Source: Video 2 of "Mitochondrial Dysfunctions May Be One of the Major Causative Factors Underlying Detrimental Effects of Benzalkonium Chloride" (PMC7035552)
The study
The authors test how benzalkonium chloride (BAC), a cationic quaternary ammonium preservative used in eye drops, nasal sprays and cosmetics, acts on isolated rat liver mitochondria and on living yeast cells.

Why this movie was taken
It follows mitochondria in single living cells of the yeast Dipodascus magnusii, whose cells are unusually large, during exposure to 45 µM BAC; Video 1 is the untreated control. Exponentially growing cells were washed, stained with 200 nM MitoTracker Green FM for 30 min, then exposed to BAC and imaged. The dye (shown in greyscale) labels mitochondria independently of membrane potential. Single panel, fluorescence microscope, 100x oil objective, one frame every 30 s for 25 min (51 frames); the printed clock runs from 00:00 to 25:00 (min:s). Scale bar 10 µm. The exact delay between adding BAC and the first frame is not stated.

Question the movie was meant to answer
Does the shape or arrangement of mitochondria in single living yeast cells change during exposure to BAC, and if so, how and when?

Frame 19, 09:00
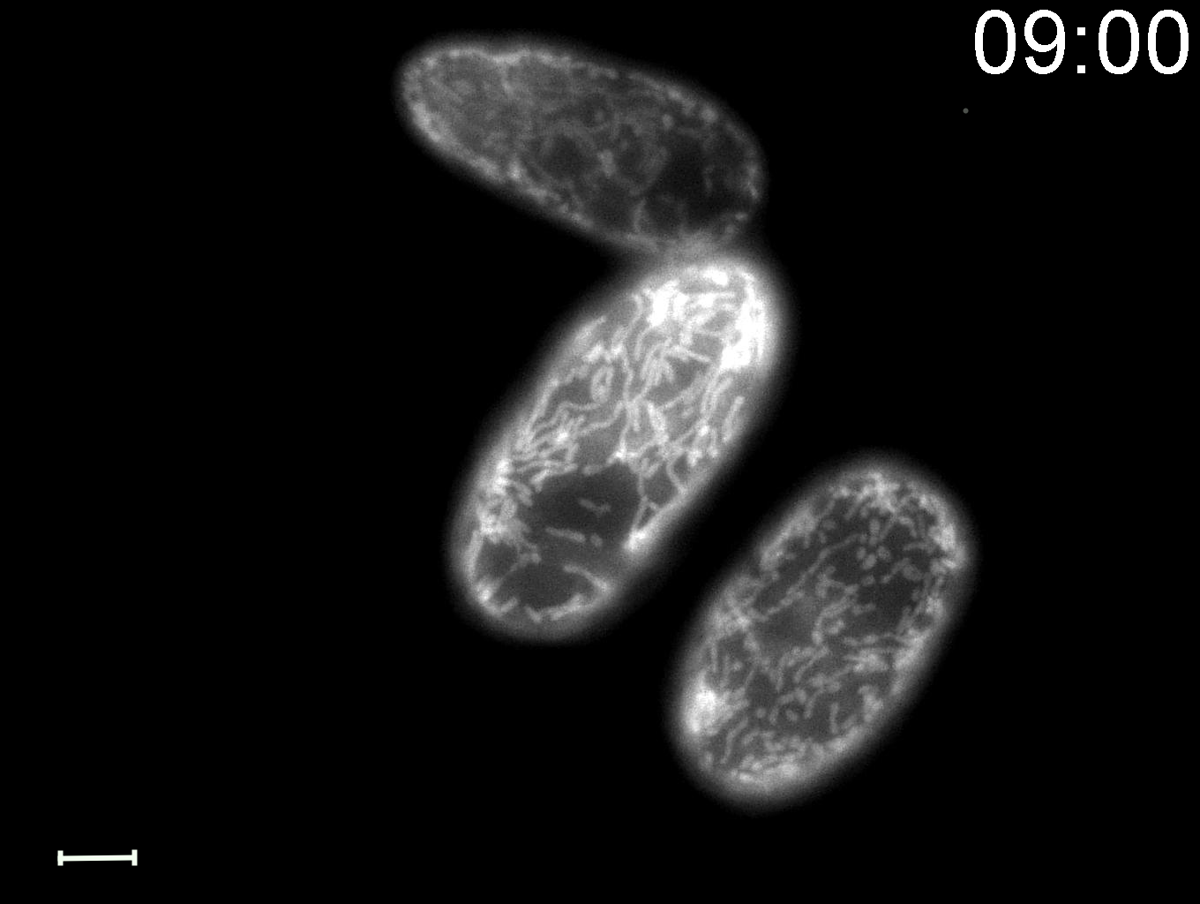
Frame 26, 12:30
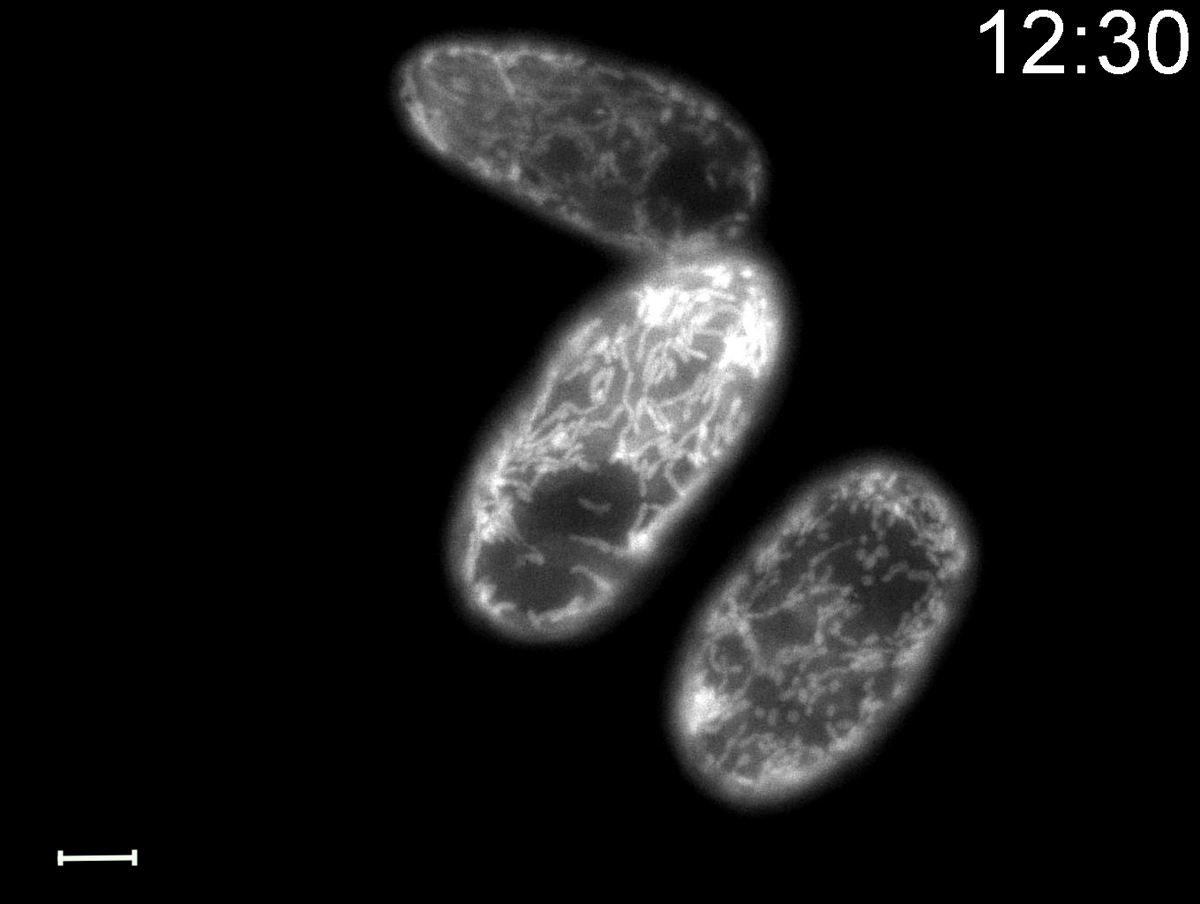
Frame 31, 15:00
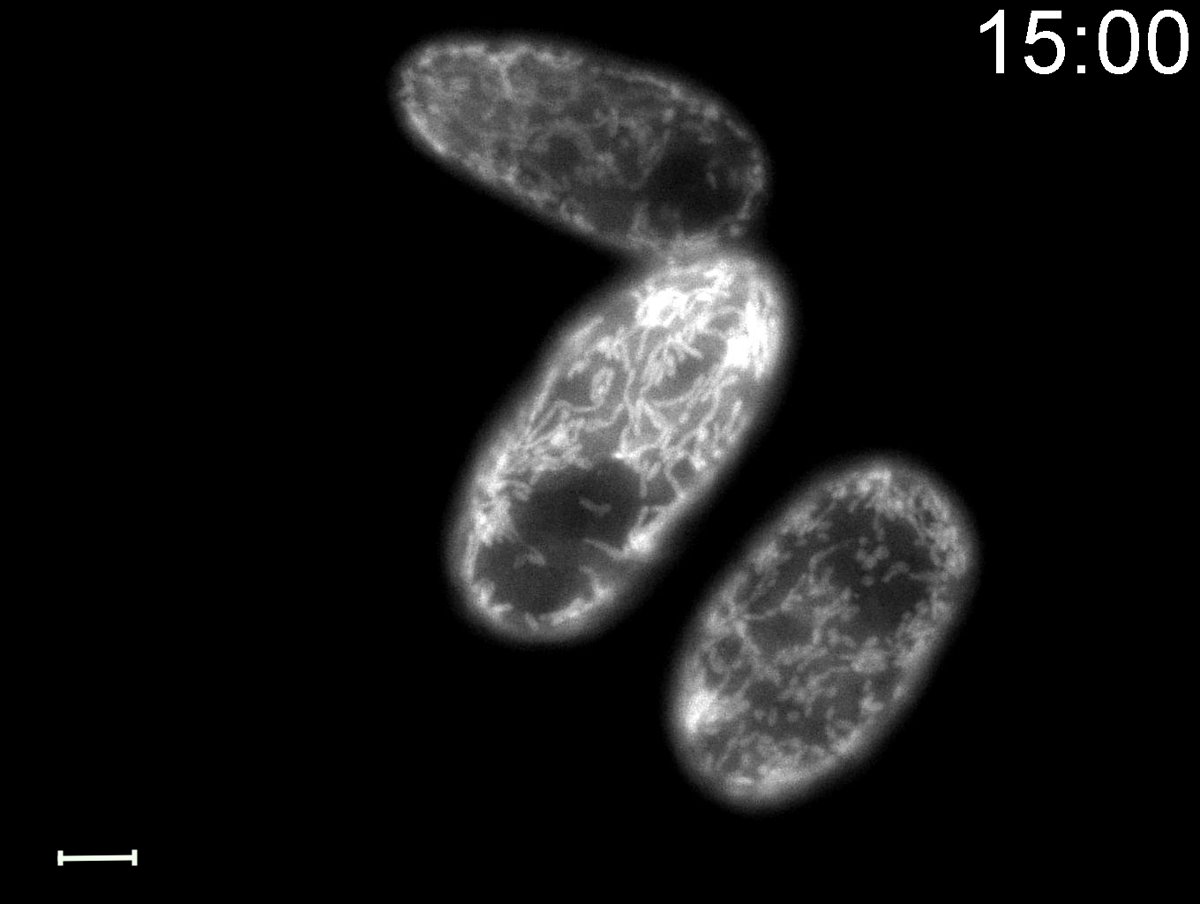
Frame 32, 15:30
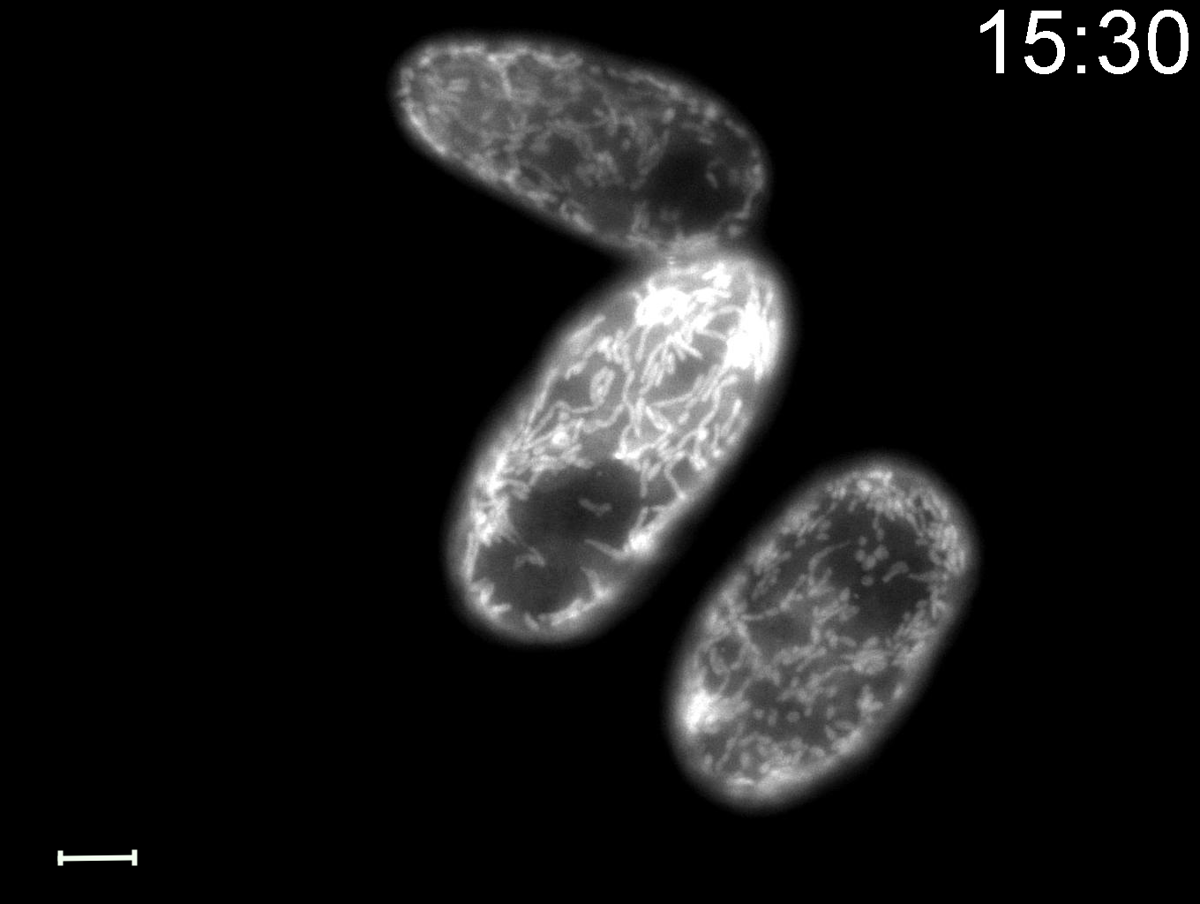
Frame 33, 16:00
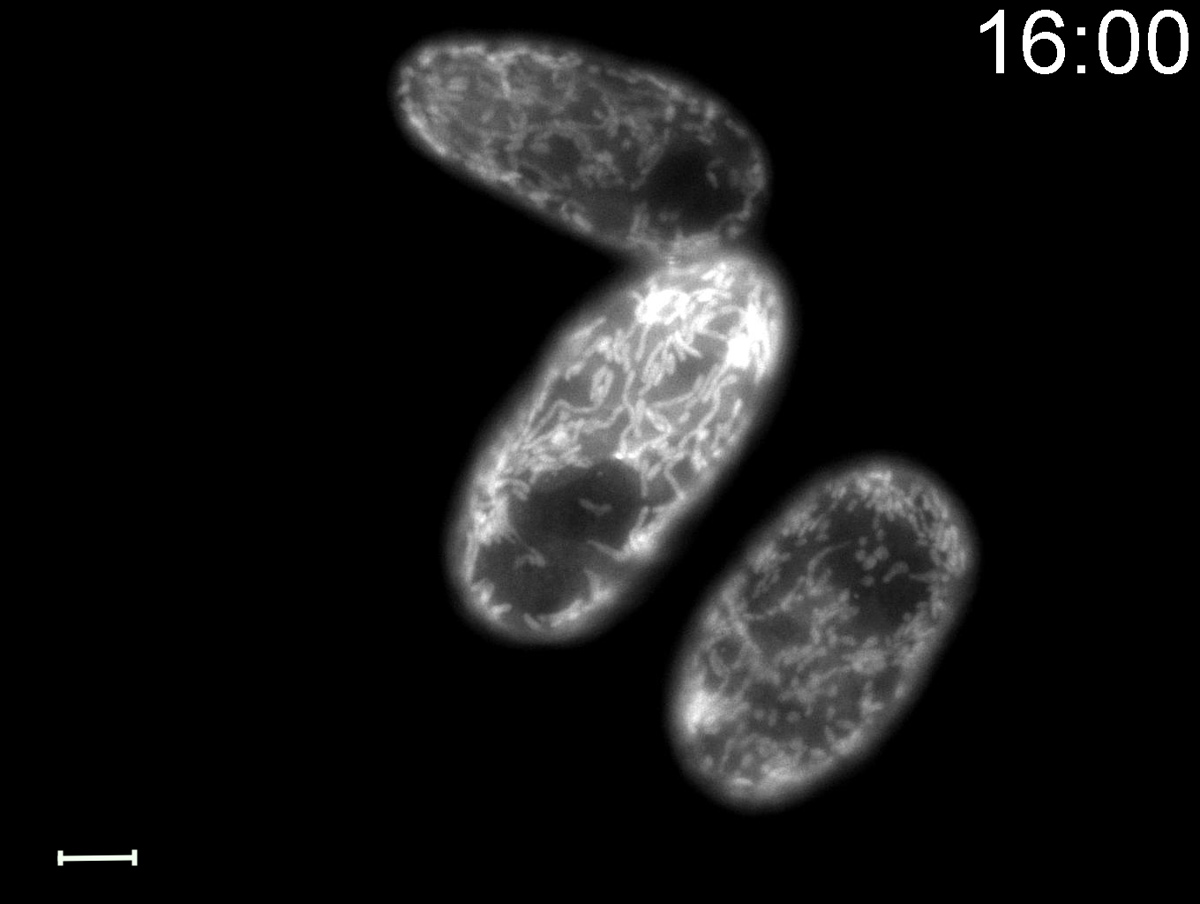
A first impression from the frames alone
Movement fades first, then mitochondria lose contrast in all three cells over a similar window. Frames: mitochondria slow progressively and are almost fixed by about 16:00, while their outlines are still crisp. Only afterwards does diffuse signal rise against them, in cells of very different brightness, without the mitochondria widening. Inference: one possible sequence is energy loss or cytoplasmic stiffening first, then a mitochondrial membrane change that lets dye out. The similar timing suggests a shared dose- or time-dependent step, but a shared display or illumination change could also synchronise the cells.

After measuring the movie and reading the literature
Mitochondria fade after an unreported jump in light
In one movie of yeast exposed to benzalkonium chloride, mitochondria slow down in all three cells, but their later loss of contrast begins only when each image suddenly collects about 2.7 times more light, so its timing cannot be credited to the chemical alone and its cause is unsettled.

The first reader saw two stages in BAC-treated Dipodascus cells: mitochondria slow, then fade into the cytoplasm in all three cells together. The order is in the pixels. The onset of the second stage coincides with a change in imaging, and no available movie separates BAC from light.

The slowing is seen in 3 of 3 cells of one movie. Displacement per 2 min falls from 2.2-2.6 px early to 1.4-1.8 px by frames 23-27 and 0.9-1.4 px at frames 33-37; the first decline is clear in cells 2 and 3 and weaker in cell 1. In the control, 2 of 3 cells keep moving and 1 of 3 slows late, with refocusing inflating the values. Energy depletion is known to arrest yeast organelles (PMC4850707), but neither ATP nor potential was measured, so the cause is untested.

The fading is also seen in 3 of 3 cells. At 15:30 photons per frame jump about 2.7-fold in every cell, the only such step in the movie. Contrast breaks within a frame of it in cells 2 and 3 and about 1.5 frames later in cell 1. Longer exposure or a brighter lamp is the likely reason, so synchrony needs no shared cellular clock. The apparent rise in diffuse signal comes from the display scale: in photon-equivalent units cytoplasm and vacuole-like regions fall, though less than mitochondria.

Why contrast falls is not settled. Bleaching towards a constant floor explains only 25-49% of it in cells 1 and 2 and 60-68% in cell 3 by the slope measure, which is a low estimate; a noise-inflated measure gives about half to all or more. Signal decay accelerates 3.4-11-fold, more than light did. Fine structures fade more than coarse ones. Preferential bleaching, light damage or dye release therefore remain possible; MitoTracker phototoxicity is documented (PMC8161535). Against light alone, 0 of 3 control cells fade despite steps of 1.25-1.48-fold and more photons per frame, but staining and dose were not matched.

The source paper reports loss of network integrity. Fig. 10b shows the fading at five-minute spacing without comment, and the passages read give no exposure settings.

Conclusion: the observation is partly confirmed; the staged leak mechanism is not supported, though not excluded. The timing is confounded by imaging. What remains is a small lead, slower mitochondria in three BAC-treated cells. The needed experiment is the light step without BAC, and BAC without the step, with a matrix-targeted protein.

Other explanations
A. BAC leak at its own time, independent of light. For: 0 of 3 control cells fade although the control had photon steps of 1.48, 1.44 and 1.25-fold; fine detail falls more than coarse in 3 of 3 cells. Against: break coincides with the light step; photon-equivalent cytoplasm and vacuole signals fall, though bleaching could hide a leak. 15%.
B. Light damage or light-driven dye release. For: timing; signal decay per frame rises 11.1, 4.3 and 3.4-fold, more than the 2.7-fold photon step; MitoTracker phototoxicity is documented (PMC8161535). Against: no swelling; control cells give more photon-equivalents per frame (183-308 against 30-75 at first and last frames) and lose only 5-18%. Brighter staining could explain that, so light dose is not compared. 35%.
C. Bleaching alone. For: all compartments fall together; implied floor is stable in cells 2 (11-14) and 3 (17-22). Against: floor falls 22->12 in cell 1, and the floor explains a minority by slope in 2 of 3 cells. 50% with preferential bleaching included.
D. Display rescaling creates the apparent rise of diffuse signal; a gain change cannot alter ratios. Black-level change alone: about 5%.
E. Focus loss: width does not broaden. About 3%.
F. Spatial smoothing at frame 32: noise autocorrelation changes only slightly, -0.41 to -0.37. About 2%.
G. Slowing from imaging or mounting, not BAC. 1 of 3 control cells also slows late (4.12->1.86 px). About 35%.
(D-F percentages are for each acting alone and overlap A-C.)

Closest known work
Nearest for the fading: PMC8161535 (opened). MitoTracker Green cells swell under imaging light, and fluorescence loss is described as bleaching compounded with light-driven potential loss. Same: light-dependent loss of mitochondrial dye. Differs: mammalian cells, super-resolution illumination, swelling, no BAC.
Nearest for the slowing: PMC4850707 (opened). Energy-depleted budding yeast show strongly reduced organelle mobility. Differs: 2-deoxyglucose plus antimycin; not BAC or D. magnusii; ATP was not measured here.
PMC7035552 (source, opened in passages): fragmentation only.
PMC7830518 (opened): D. magnusii under t-BHP, oxidative stress and fragmentation; no slowing in passages read. PMC10816539 (opened): t-BHP fragmentation in D. magnusii.
PMC4811765, PMC6857596: search abstracts only, not opened.
Left as new: only the measured slowing of mitochondria in 3 BAC-treated cells of one movie, cause untested.

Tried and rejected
Rejected or narrowed: my earlier claim that bleaching over a floor explains most of the fading (a check does not support it in 2 of 3 cells by slope); raw display brightness (appears rescaled each frame); quantised median noise, replaced by residual variance and photon-transfer slope, both showing the drop at frame 32; frame correlation, affected by noise and refocusing; the pre-step rise in mitochondria/cytoplasm ratio (mask bias). BAC frames 1-4 were left out of slowing because 2-min windows span a focus or position jump at frame 4/5; 30-s displacement there was 1.3-1.9 px, also declining later. Limits: photon-equivalents ignore read noise and compression, so late values are uncertain; the control has dropped frames, refocusing and only 14-15 patches in cells 1 and 2.

